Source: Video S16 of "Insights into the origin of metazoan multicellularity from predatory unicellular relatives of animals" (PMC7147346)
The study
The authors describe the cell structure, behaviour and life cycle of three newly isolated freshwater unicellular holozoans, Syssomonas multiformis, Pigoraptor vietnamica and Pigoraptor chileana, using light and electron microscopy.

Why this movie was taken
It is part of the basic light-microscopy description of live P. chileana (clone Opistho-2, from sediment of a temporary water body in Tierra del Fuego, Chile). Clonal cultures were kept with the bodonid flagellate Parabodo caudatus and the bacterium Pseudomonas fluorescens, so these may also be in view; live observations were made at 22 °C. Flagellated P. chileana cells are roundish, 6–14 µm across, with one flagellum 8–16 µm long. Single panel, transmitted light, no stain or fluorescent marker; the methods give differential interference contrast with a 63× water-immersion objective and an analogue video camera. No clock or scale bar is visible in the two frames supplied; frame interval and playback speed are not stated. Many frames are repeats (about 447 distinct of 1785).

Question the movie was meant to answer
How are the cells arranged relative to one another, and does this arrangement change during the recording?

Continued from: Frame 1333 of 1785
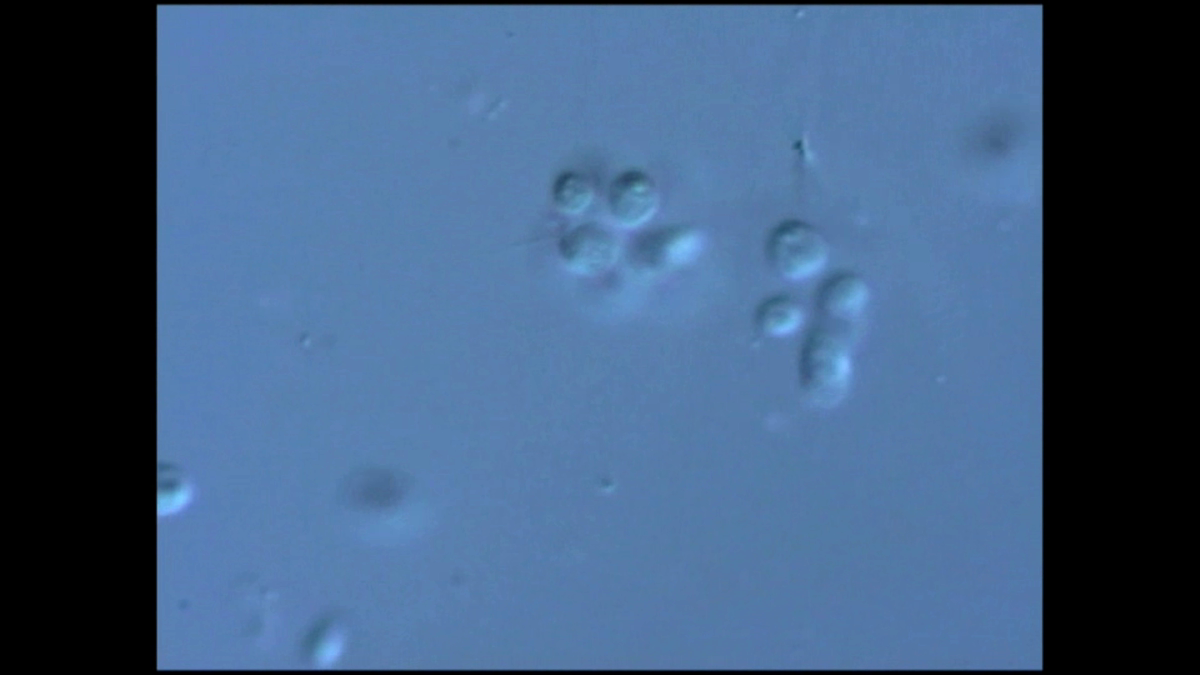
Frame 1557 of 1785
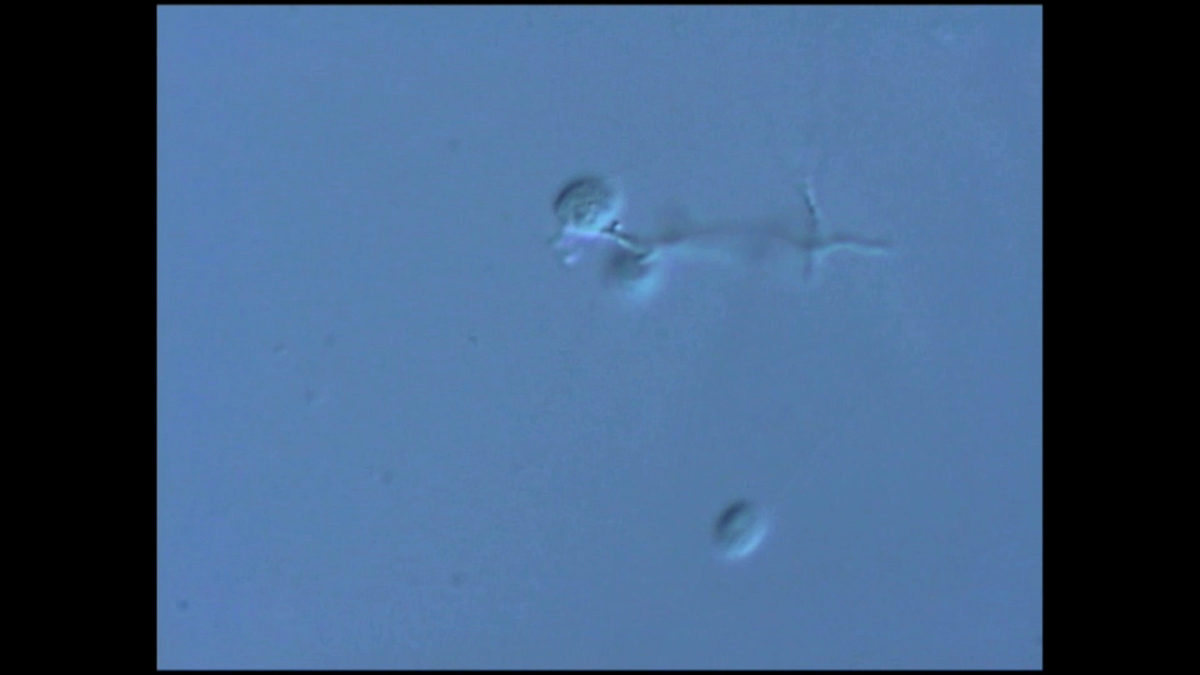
The aggregate breaks up further, until only two cells are left at the strand. The mobile cluster strings out into a chain and divides. Its largest granular cell swings back to the core and fades from view against the core's edge, while a pair and a trio each travel away as compact units. Small groups can therefore stay together without the strand, which fits cell–cell adhesion, while one cell returns toward the core. Another single cell slides off the core and drifts away.

About seven cells remain when the scene fades into a later one after an unstated gap; only about three are then sharp at the strand. One of these lifts off in view, crosses the strand and moves away out of focus. After another such fade two cells remain, one of them out of focus, and the upper one shifts along the strand while a swimmer passes without stopping. The core's attachment is therefore reversible, though most of its losses fall in the gaps.

The exposed strand runs unbroken from the core site to the forked piece and outlasts its cells, so it is probably debris or bacterial filaments that served as a perch or food source. While in focus, the lower cell holds a straight, motionless process about 20 µm long, pointing away from the strand. It is longer than the 8–16 µm flagellum, so a filopodium is more likely.

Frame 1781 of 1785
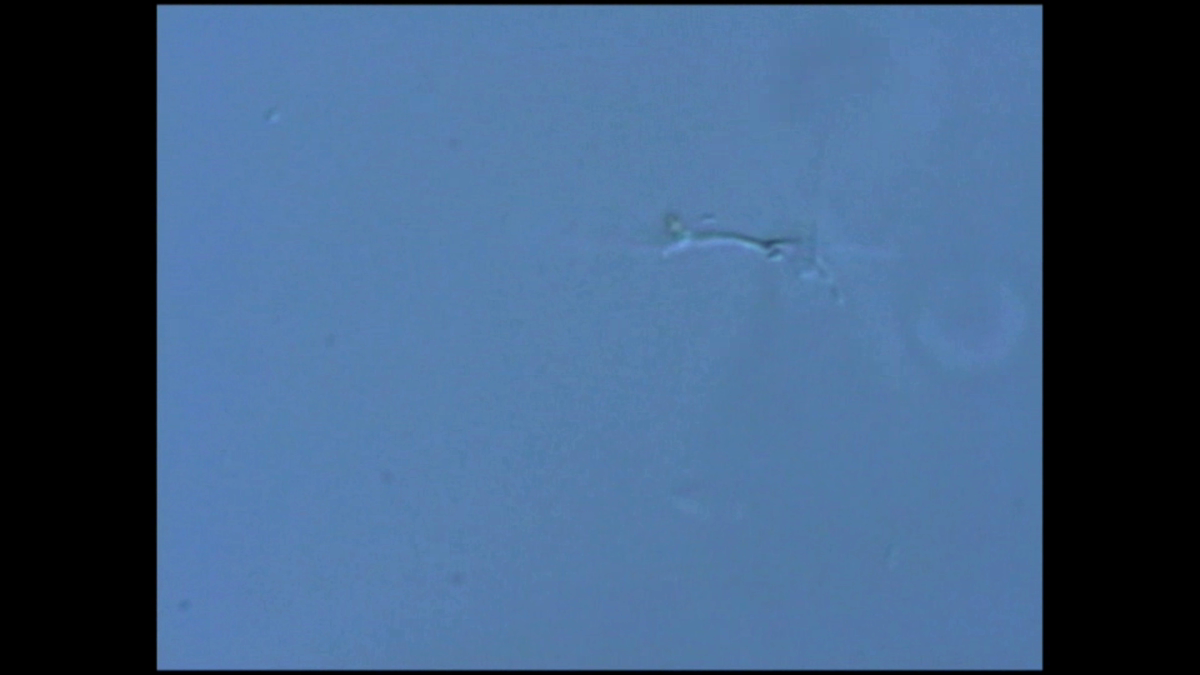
The aggregate finishes dispersing: the last two cells leave one at a time, and the strand is left bare. The upper cell goes first, and its departure is seen: it slides down off the strand's end, elongates and glides some 40 µm away, blurring as it leaves the focal plane. Such smooth, directed movement fits flagellar swimming. Other swimmers pass nearby without settling.

The second cell stays much longer, through two further fades in the recording, after which it is still in the same place. In focus it is rounded and granular, with a faint, straight process pointing away from the strand, like the one seen before on the lower cell, so it is probably the same cell. Near the end its blurred image shifts along the strand, crosses it and moves steadily away while growing fainter. The site is then empty although the strand there is sharp, so this cell too appears to detach and swim off rather than merely blur.

The staggered losses show that cells can let go one by one; they do not reveal the trigger, which could be exhausted food or disturbance acting at different times. In the same study's movie of joint feeding on a dead *Parabodo*, cells also gather at a branched strand and later leave it bare, so a shared meal is a plausible but unseen reason for this gathering. No division or fusion is evident.

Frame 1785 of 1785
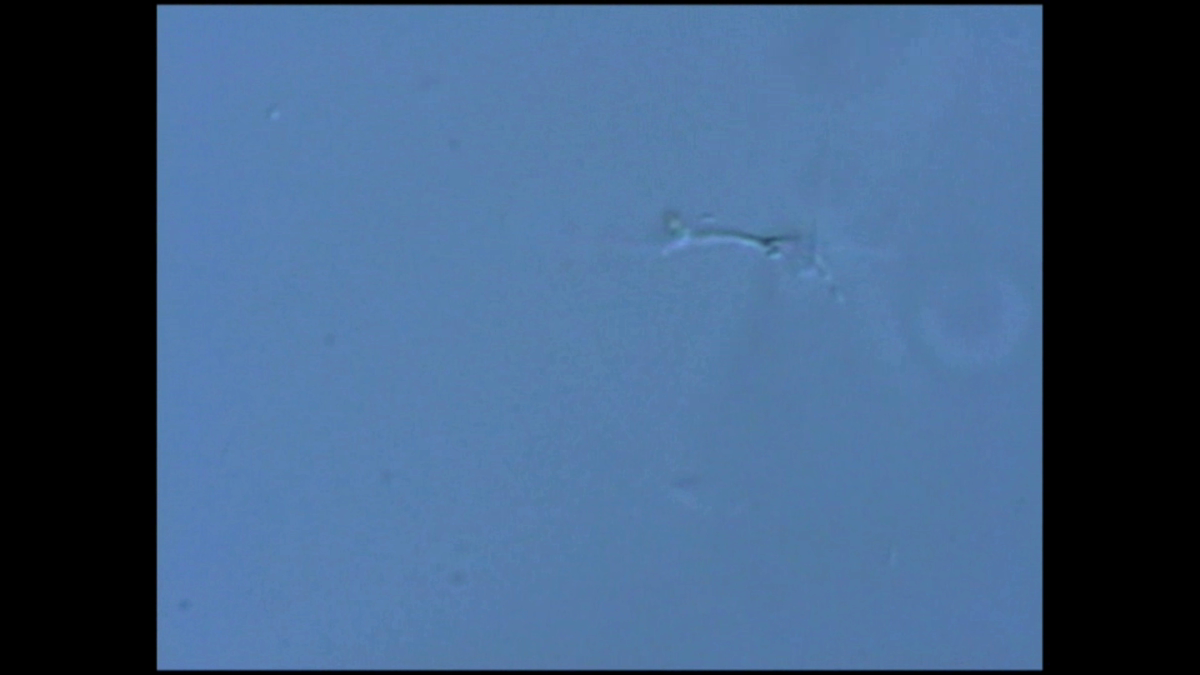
The system changes little over these last few frames: no *Pigoraptor* cell returns to the bare strand, and the strand keeps its shape and branches. A faint, very blurred patch from the last departing cell is still moving off and fading, so that cell is leaving the focal plane as well as the strand; where it goes is unseen. The interval is too short to show whether cells would settle there again. One broad, blurred ring nearby stays put; it looked like a rounded cell when the focus was nearer its level, so it is probably a resting cell away from the strand.

Overall, the arrangement changed from a crowded gathering with a temporarily held core to an empty strand. That fits weak, reversible attachment, to the strand or between cells, rather than a permanent colony.

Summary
*Pigoraptor chileana* cells live singly but can gather through weak, reversible attachment. Frame numbers serve as times because the frame interval is unknown, and the recording is a series of scenes joined by fades (near 634–664, 832–862, 1050–1090, 1438–1462, 1513–1531, 1606–1624 and 1705–1723). Only the third is labelled, "~1 min elapsed". At frame 1 the cells form a crowded, irregular, three-dimensional aggregate around a forked strand. By 205–221 a few cells hold their neighbours while others move around them, probably by flagellar swimming. From about 329 to 1048 a core, at times about a dozen cells, stays at the strand; the swimming crowd is largely gone after the first gap, and some later visitors come and leave. After the one-minute gap about eight or nine core cells remain. A cluster of five or six then peels off (1111–1300) and divides: one cell returns to the core, while a pair and a trio leave as units (1363–1435). The rest go mostly during gaps, but three single departures are seen (1489–1522, 1558–1582, 1759–1783). The strand is bare at the end and is probably debris or bacterial filaments that served as a perch or food source. Division, fusion and feeding were not seen.

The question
The movie answers this largely. The cells are arranged as a loose, irregular, multilayered aggregate without a visible common envelope (frames 1, 221), with a core of fixed neighbours at a strand among widely spaced cells (549–1048). The arrangement clearly changes: outer cells exchange, core cells keep their neighbours for long stretches, a small group splits off and divides (1111–1435), and the last cells leave singly. Seen departures and a sharp strand without its cells show real loss at this site. The fades and focus changes make cell counts, the rate of change and many losses uncertain. Contacts are unresolved, and the cells' final destination was not seen.

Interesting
1. The core sits along one strand, present from frame 1, that outlasts every cell (1, 549, 1186–1216, 1785). It may seed aggregation as a foothold or food patch. In the same study's movie of joint feeding on a dead *Parabodo*, cells likewise gather at a branched strand and later leave it bare. Co-location is clear; its role is a guess. Offer clean fibres, bacterial filaments, dead prey and no strand, then compare settlement and, with labelled food, uptake.

2. Five or six cells detach together, and a pair and a trio later travel as compact units (1300–1435). This suggests cell–cell adhesion independent of the strand, though a shared current could also carry them. Confidence is high for group movement, moderate for adhesion. Track cells and tracer beads in three dimensions, and apply gentle flow or remove calcium.

3. Fine, straight threads about 20 µm long extend from the core (868–1048), and one late strand-held cell bears a similar, motionless process (1462–1525). They are longer than the 8–16 µm flagellum, so filopodia are the likelier reading, perhaps anchoring cells or sensing surroundings; bacterial filaments remain possible. In the related protist *Capsaspora*, filopodia serve substrate adhesion, and their retraction accompanies aggregation (PMC13171883). Confidence is low to moderate. Stain actin, tubulin and membrane, and test whether actin inhibitors release cells.

